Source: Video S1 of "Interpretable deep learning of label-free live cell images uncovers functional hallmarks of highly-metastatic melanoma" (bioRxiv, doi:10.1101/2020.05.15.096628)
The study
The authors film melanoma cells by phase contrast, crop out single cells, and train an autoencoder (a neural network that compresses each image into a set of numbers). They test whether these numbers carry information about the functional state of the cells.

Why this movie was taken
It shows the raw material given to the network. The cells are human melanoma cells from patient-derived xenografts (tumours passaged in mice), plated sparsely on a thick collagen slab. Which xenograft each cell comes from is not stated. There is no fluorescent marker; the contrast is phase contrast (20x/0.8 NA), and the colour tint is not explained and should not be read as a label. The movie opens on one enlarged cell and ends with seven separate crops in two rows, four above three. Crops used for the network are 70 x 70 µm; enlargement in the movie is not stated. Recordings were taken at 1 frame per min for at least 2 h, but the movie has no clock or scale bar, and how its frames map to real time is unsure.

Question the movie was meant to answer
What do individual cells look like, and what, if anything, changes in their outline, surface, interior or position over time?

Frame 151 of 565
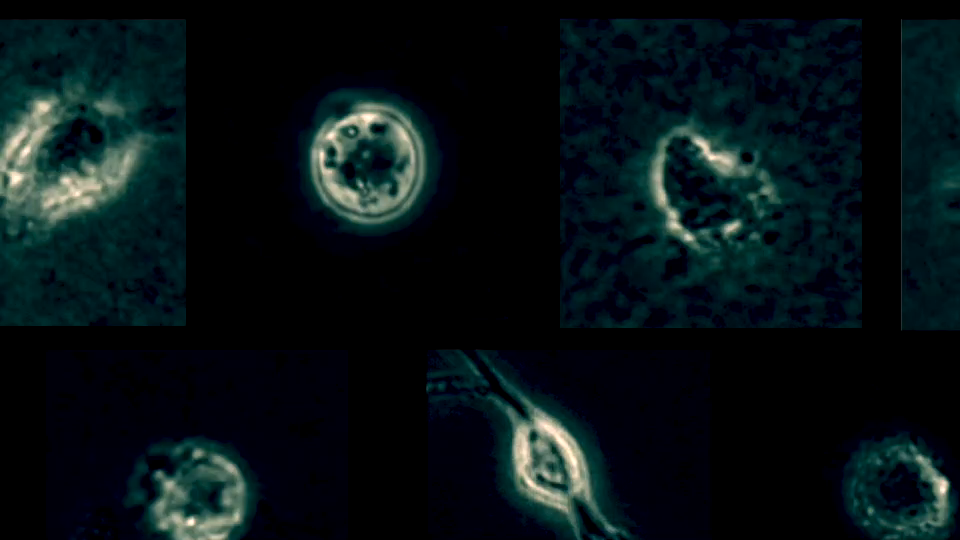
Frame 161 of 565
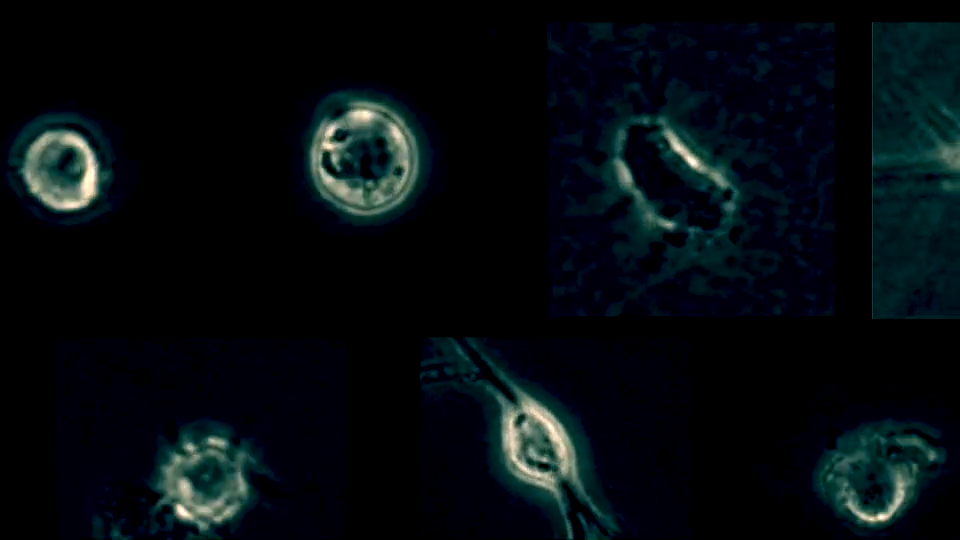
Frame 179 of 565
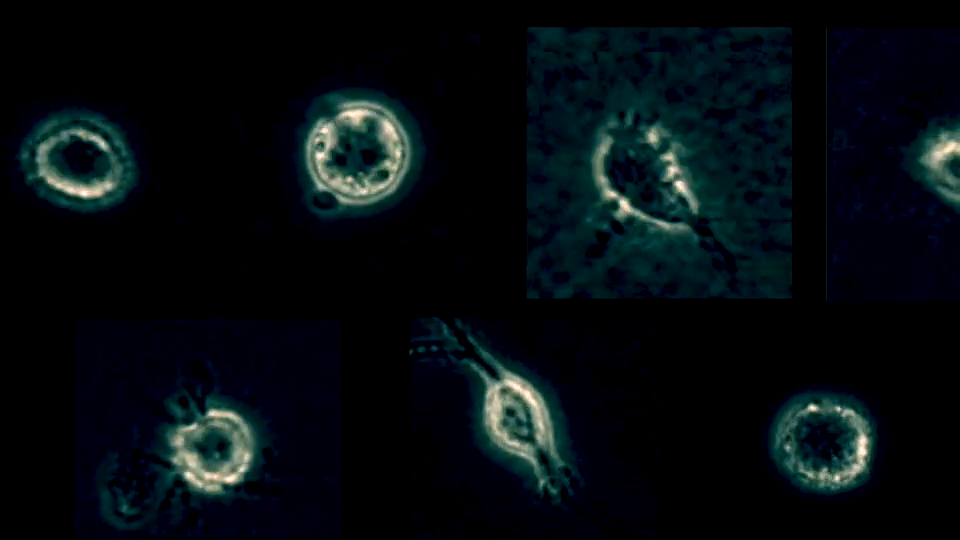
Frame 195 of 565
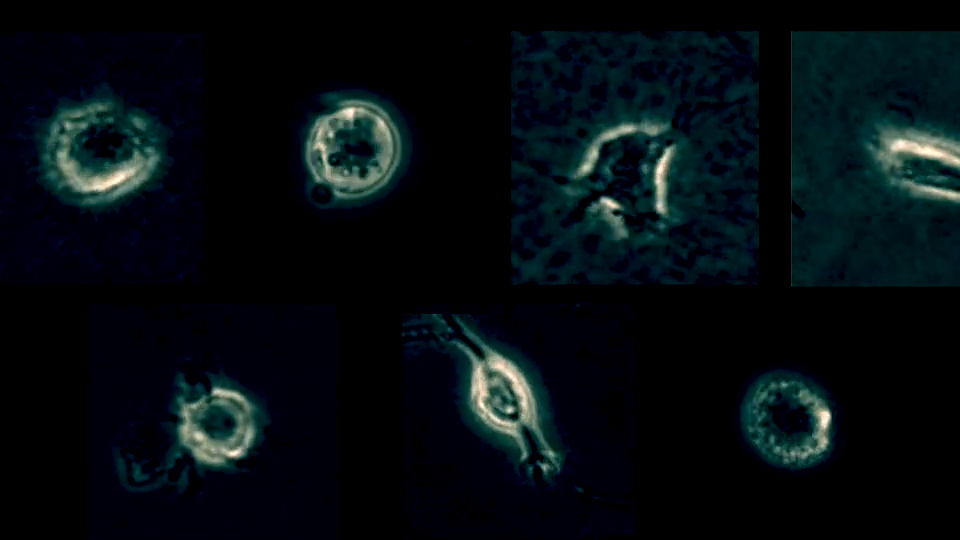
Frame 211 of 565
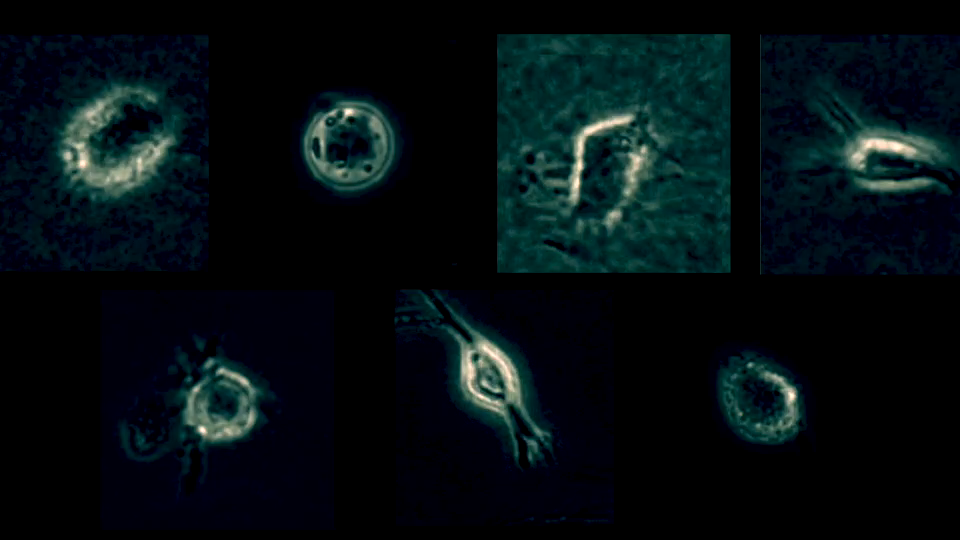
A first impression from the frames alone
The granular cell goes through a short burst of lobe, collapse and fuzzy rim after a long quiet spell. Frames show a round to oval disc with a slowly changing bright rim patch for most of the clip. Then, within a few frames, it throws out a large curved lobe (161, 452), becomes narrower or compact and ring-like (162, 226, 516), and gains a fuzzy granular margin (519) just before the restart. Surface activity in this cell is therefore concentrated in one episode on one side, and the patch may mark the site beforehand. Inference: a local loss of membrane–cortex attachment could release a giant bleb or circus-like movement that the cortex quickly recovers; a shift towards rounding or death is also possible. Replays show one event, so its recurrence is unknown.

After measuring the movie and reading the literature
Melanoma cell throws one giant surface bubble, then narrows
After a long stretch of small changes, one round melanoma cell shifts its bright rim to the side, pushes out one large short-lived bubble away from that rim, and narrows to a compact bright ring just before its clip restarts.

The burst is real, but it is one event in one cell. The granular cell keeps a roughly round outline with its bright patch on the right. In the last dozen displayed frames it forms a bright arc, pushes out a large lobe at upper right, crumples it, narrows to a bright ring and ends with a fuzzy cap. Each lap drops different frames, so the laps together show the lobe in at least four or five distinct images, in consistent order. In three laps, none of 148 earlier frames reaches the lobe's radius or low solidity.

The mechanism is untested. There are no actin, myosin or membrane labels, sampling is coarse, and the clip stops after the burst. The one geometric test I could run in another cell did not establish the relation. In Video S2 all nine clear bleb frames lay over 90 degrees from the bright rim, but permutation gave p = 0.09, non-bleb frames of the same cell gave 140 degrees, and two bleb-free cells gave 131 and 168. The detector favours opposition by itself and misplaces the bleb in some frames.

In this event the bright patch does not mark the lobe site. It starts within about 30 degrees, then turns clockwise by 65-79 degrees under several brightness cut-offs and is well away by eruption. The arc may be contracting cortex, or simply a thicker part of the body.

The narrowing is less certain in size than the lobe. It is 7-32% at five of six thresholds and reverses at the highest, because the cell brightens and the display scale shifts. Sharpness is steady through most of the lobe and falls a little in the last four images, so slight defocus may add to the fuzzy ending.

An ordinary large bleb is the best reading. Circus movement is less likely because the lobe keeps its angle. Death cannot be excluded, although the area partly recovers. A cell in Video S2, shown in Fig. 1A, makes large blebs in about seven detected episodes over three hours and persists; it is one of five cells measured for blebs. Video S8 shows compaction without a lobe.

The paper reports dynamic surface blebbing and illustrates it, without describing this episode. The nearest paper opened describes many blebs in rounded melanoma cells and a giant one under confinement. What remains new is small: one arc turning before one bleb. The uncut recording, faster sampling and labels would test it.

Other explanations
1. Circus movement (a bleb travelling round the rim), about 10%. For: the arc turns 65-79 deg. Against: the lobe stays at +15 to +35 deg in the radius measure. Fast travel between frames is untested.
2. Start of death or permanent rounding, about 15% (may overlap with the bleb). For: compact bright ring and end of clip. Against: one lobe; outline area back within about 11% of its earlier value at five of six thresholds. Untested: no later frames or death marker.
3. Second cell or debris, under 3%: the lobe grows from and returns into the outline, nothing remains.
4. Focus jump or splice as cause of the lobe, under 5%: sharpness index is steady through most of the lobe and lap matches are in order. A mild focus or height change in the last four images is possible (0.12-0.14 against 0.157). The restart is a real cut, after the burst.
5. Display scaling, partly true: explains background jumps and part of the brightening, and makes area threshold-dependent; does not explain lobe radius, solidity or arc angle.
6. The patch marks the site beforehand: came out against in this 1 event; it moves away before eruption. With one event, no general rule follows.

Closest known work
Nearest opened: PMC4522647, Logue 2015 (passages): A375 melanoma cells on uncoated glass are round with many blebs; under confinement they form one very large bleb. Same: large bleb in a rounded melanoma cell. Differs: confined, persistent, labelled; here unconfined, transient, label-free.
Source preprint 10.1101/2020.05.15.096628 (opened): dynamic blebbing of round melanoma cells with a one-cell strip; same phenomenon, no account of this order of events.
PMC3283740 (opened, passages): ROCK-dependent, caspase-3-independent blebbing in SW620 colorectal cells; supports non-apoptotic blebbing; other cell type.
PMC10753850 (opened, passages): commentary on melanoma blebs and survival signalling; no event geometry.
Search results only, not opened: PMC8253594 and PMC13364714 (leader blebs in confined melanoma), PMC4632591 (bleb retraction model), PMC8982894 (cortical contraction waves in mouse embryo).
Left as new: only the turn of the bright arc before one bleb, in one cell.

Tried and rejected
First montage cropped off the cell; redone. Tight cross-lap frame matching failed because of compression; looser thresholds gave monotone matches. Template match of this cell to Video S2: scores of 0.86-0.91 with inconsistent scale and frame, so no identity claimed.
Bleb opposite rim in Video S2: not established (p = 0.09, n = 9; non-bleb frames also median 140 deg; bleb-free cells 131 and 168 deg). The same detector on S1 gave 101-139 deg in five lobe frames, but 128-180 deg in frames without a lobe (324, 515, 454-456), and placed the bleb on the wrong side in frame 387 (-175 deg) and at +70 deg in 326. It is unreliable for this question; lobe angle in this report comes from the radius measure.
Area dip: reversed at one of six thresholds. Bleb counts in Video S2 are lower bounds because dark bubbles escape the threshold. Searches for travelling blebs and rounded-cell oscillation gave no closer match.

